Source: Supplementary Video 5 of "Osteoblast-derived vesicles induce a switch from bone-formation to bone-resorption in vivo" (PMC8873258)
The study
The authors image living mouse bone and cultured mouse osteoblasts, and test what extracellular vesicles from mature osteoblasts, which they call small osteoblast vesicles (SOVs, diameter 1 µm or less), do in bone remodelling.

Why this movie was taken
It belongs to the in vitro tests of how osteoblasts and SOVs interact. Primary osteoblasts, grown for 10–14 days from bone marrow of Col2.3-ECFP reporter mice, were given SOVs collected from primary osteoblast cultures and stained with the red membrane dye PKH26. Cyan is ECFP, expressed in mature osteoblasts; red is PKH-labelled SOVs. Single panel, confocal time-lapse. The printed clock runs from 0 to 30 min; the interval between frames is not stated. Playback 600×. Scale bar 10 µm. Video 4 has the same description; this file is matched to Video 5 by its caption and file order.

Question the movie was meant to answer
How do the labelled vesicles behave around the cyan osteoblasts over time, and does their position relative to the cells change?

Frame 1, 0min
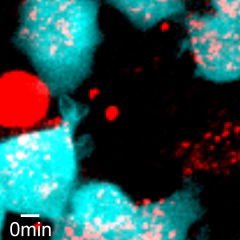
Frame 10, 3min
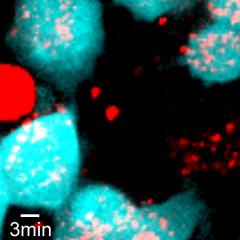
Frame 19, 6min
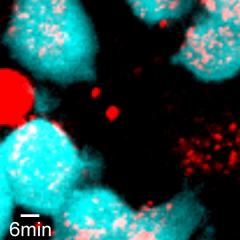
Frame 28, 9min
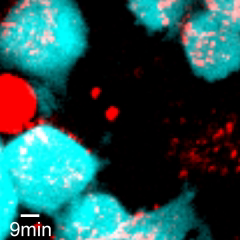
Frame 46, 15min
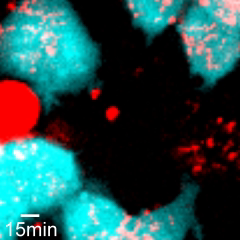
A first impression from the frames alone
An osteoblast appears to pass over a substrate-bound PKH punctum and leave it behind. Seen: a faint punctum sits outside this cell at 0 and 3 min, is overlapped by the new ECFP sheet at 6 min, and cannot be picked out at 9-12 min while the cell body covers that spot. After the cell withdraws, a punctum is again visible at nearly the same place (clear at 18 min, fainter at 24-30 min, within about 1-2 µm by eye). Inference: the cell crawled over a stuck particle without taking it up. If so, this movie holds its own counterexample to reading overlap as uptake. It also contrasts with the smaller open-space particle, which left its place after contact. Particle adhesion, size, or the part of the cell that makes contact could decide between pickup and passing over.

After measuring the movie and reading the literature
Osteoblast covers a dye-labelled speck, then leaves it
In one event, the image of a bone-forming cell covered a tiny dye-labelled speck in three successive images and then moved off, leaving a speck in the same place and about as bright, so overlap in a flat image does not by itself show that a vesicle was taken up.

Bone-forming cells were given vesicles stained with a red membrane dye, and the movie is described as cells taking them up. The question is whether one faint speck was instead covered and left behind. It was, once.

What speaks against comes first. This is one speck and one event in 11 images taken 3 min apart. Under the full cell body the speck is not demonstrably seen: 9 min is unreadable, and the dim signal at 12 min could be chance (12% of similar in-cell pixels match it). No depth information exists, so contact cannot be tested. Video 4, the only other movie with the red dye, gave no repeat in 4 candidate sites, and Video 5 gave no accepted second case among 11.

What is seen: the speck lies just outside the brightest osteoblast at 0 and 3 min. A thin cyan sheet covers it at 6 min and it shows through. The cell body covers the place at 9 and 12 min. As the edge withdraws a speck is there at 15 min, clear at 18, overlapped by a thin lamella at 21, and alone in empty space at 24-30. After registration its mean position before and after agrees to about 0.15 µm, safely within 0.5 µm, and its brightness is similar. It is the only speck of its strength in that empty area, with a chance match below 0.5% per frame. The first reader's refutation criteria are not met.

The strongest test is persistence. The speck is at one fixed place in 9-10 of 11 images, as two pieces of extracellular debris are (10-11 at the same setting). Puncta in three cyan regions and one unlabelled patch never reach 9 (maximum 7, medians 2-3), at five thresholds. It therefore does not behave like something carried inside a cell.

Inferred, not shown: that it is stuck to the substrate, that the cell touched it, and that nothing was taken from it. A second particle at the same place, a static remnant of an unlabelled cell, or capture and return in the unseen minutes remain possible. Vesicle or dye aggregate cannot be told. The contrast with the nearby brighter particle that shifted by 24 min is one against one.

The paper's passages and Fig. S1 do not report this. Its uptake claim also rests on a tracked particle and imaging flow cytometry and is not overturned. Nearest known: HT1080 cells move over stationary exosome deposits and leave most behind, while engulfing others. What is left as new is one osteoblast example, useful mainly as a caution about reading flat overlap as uptake.

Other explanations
Identity rivals (share the other ~25%):
1. Two particles: the first taken up, another exposed or dropped by the retreating cell at the same place (about 8%). For: not demonstrably seen at 9-12 min. Against: match within 0.5 µm, chance <0.5% per frame; similar brightness.
2. Punctum in or on a thin ECFP-negative cell or a fixed cell remnant below (about 10%). For: a diffuse PKH patch nearby is uncovered after 12 min. Against: puncta in the one ECFP-negative patch tested recur at most 7 of 11 times. A static remnant is not excluded.
3. Transient capture then release in place (about 5%): untested, 3-min sampling.
4. Codec ghost or noise (about 2%). Against: it reappears after full cyan coverage, with new pixel values at each time point.

Separate question, compatible with the best explanation: overhang without contact (about 30%). Confocal section thickness was not found in the passages read; it can be neither confirmed nor excluded.

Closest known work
Nearest: PMC7190671 (opened, passages; Sung 2020). In HT1080 cells exosome deposits were "largely stationary as the cell moved over them" (85% moved <2 µm) and were left behind; other deposits were engulfed 1-20 min (median 6) after filopodial contact (58 events). Same: fixed extracellular vesicles passed over and left. Differs: cancer cells, self-deposited CD63 exosomes, pH reporter, many events. Left as new here: only the cell type and a PKH particle already present at the start, n = 1.
PMC5691206 (opened, passages): cell fronts usually clear substrate microparticles when internalization is faster than passage (about 2 against 6 min for 1 µm beads); some remain and are taken by following cells. Inert beads, aggregates.
PMC5699187, PMC8741769, PMC7293335 (search openings only): cautions on lipophilic dye labelling. PMC10454939 (opening only): uptake of osteoblast matrix vesicles.

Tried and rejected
The 12-min dim signal as proof that the speck is seen under the cell body: rejected, 12% of comparable pixels match it. First-pass maximum of 6 for cell puncta (two reference frames only): rerun over all frames, maximum is 7. A bright-red-border site (x4,y92; 1/1 hit) and a looser detector's site (x34,y96; 2/2 in a check, not retained when restricted to first sightings) sit beside the saturated red body or in cell-edge puncta; not accepted as repeats. Cluster at x35,y121: also at that border. Site x80,y141 (2/6) did not persist. Faint matches near x108,y40: weak speckle. Phase correlation of cell puncta: unreliable (error 0.93-0.97). Particle size as pickup rule: untestable at one each; the moved particle is much brighter (response about 97 against 20-35).

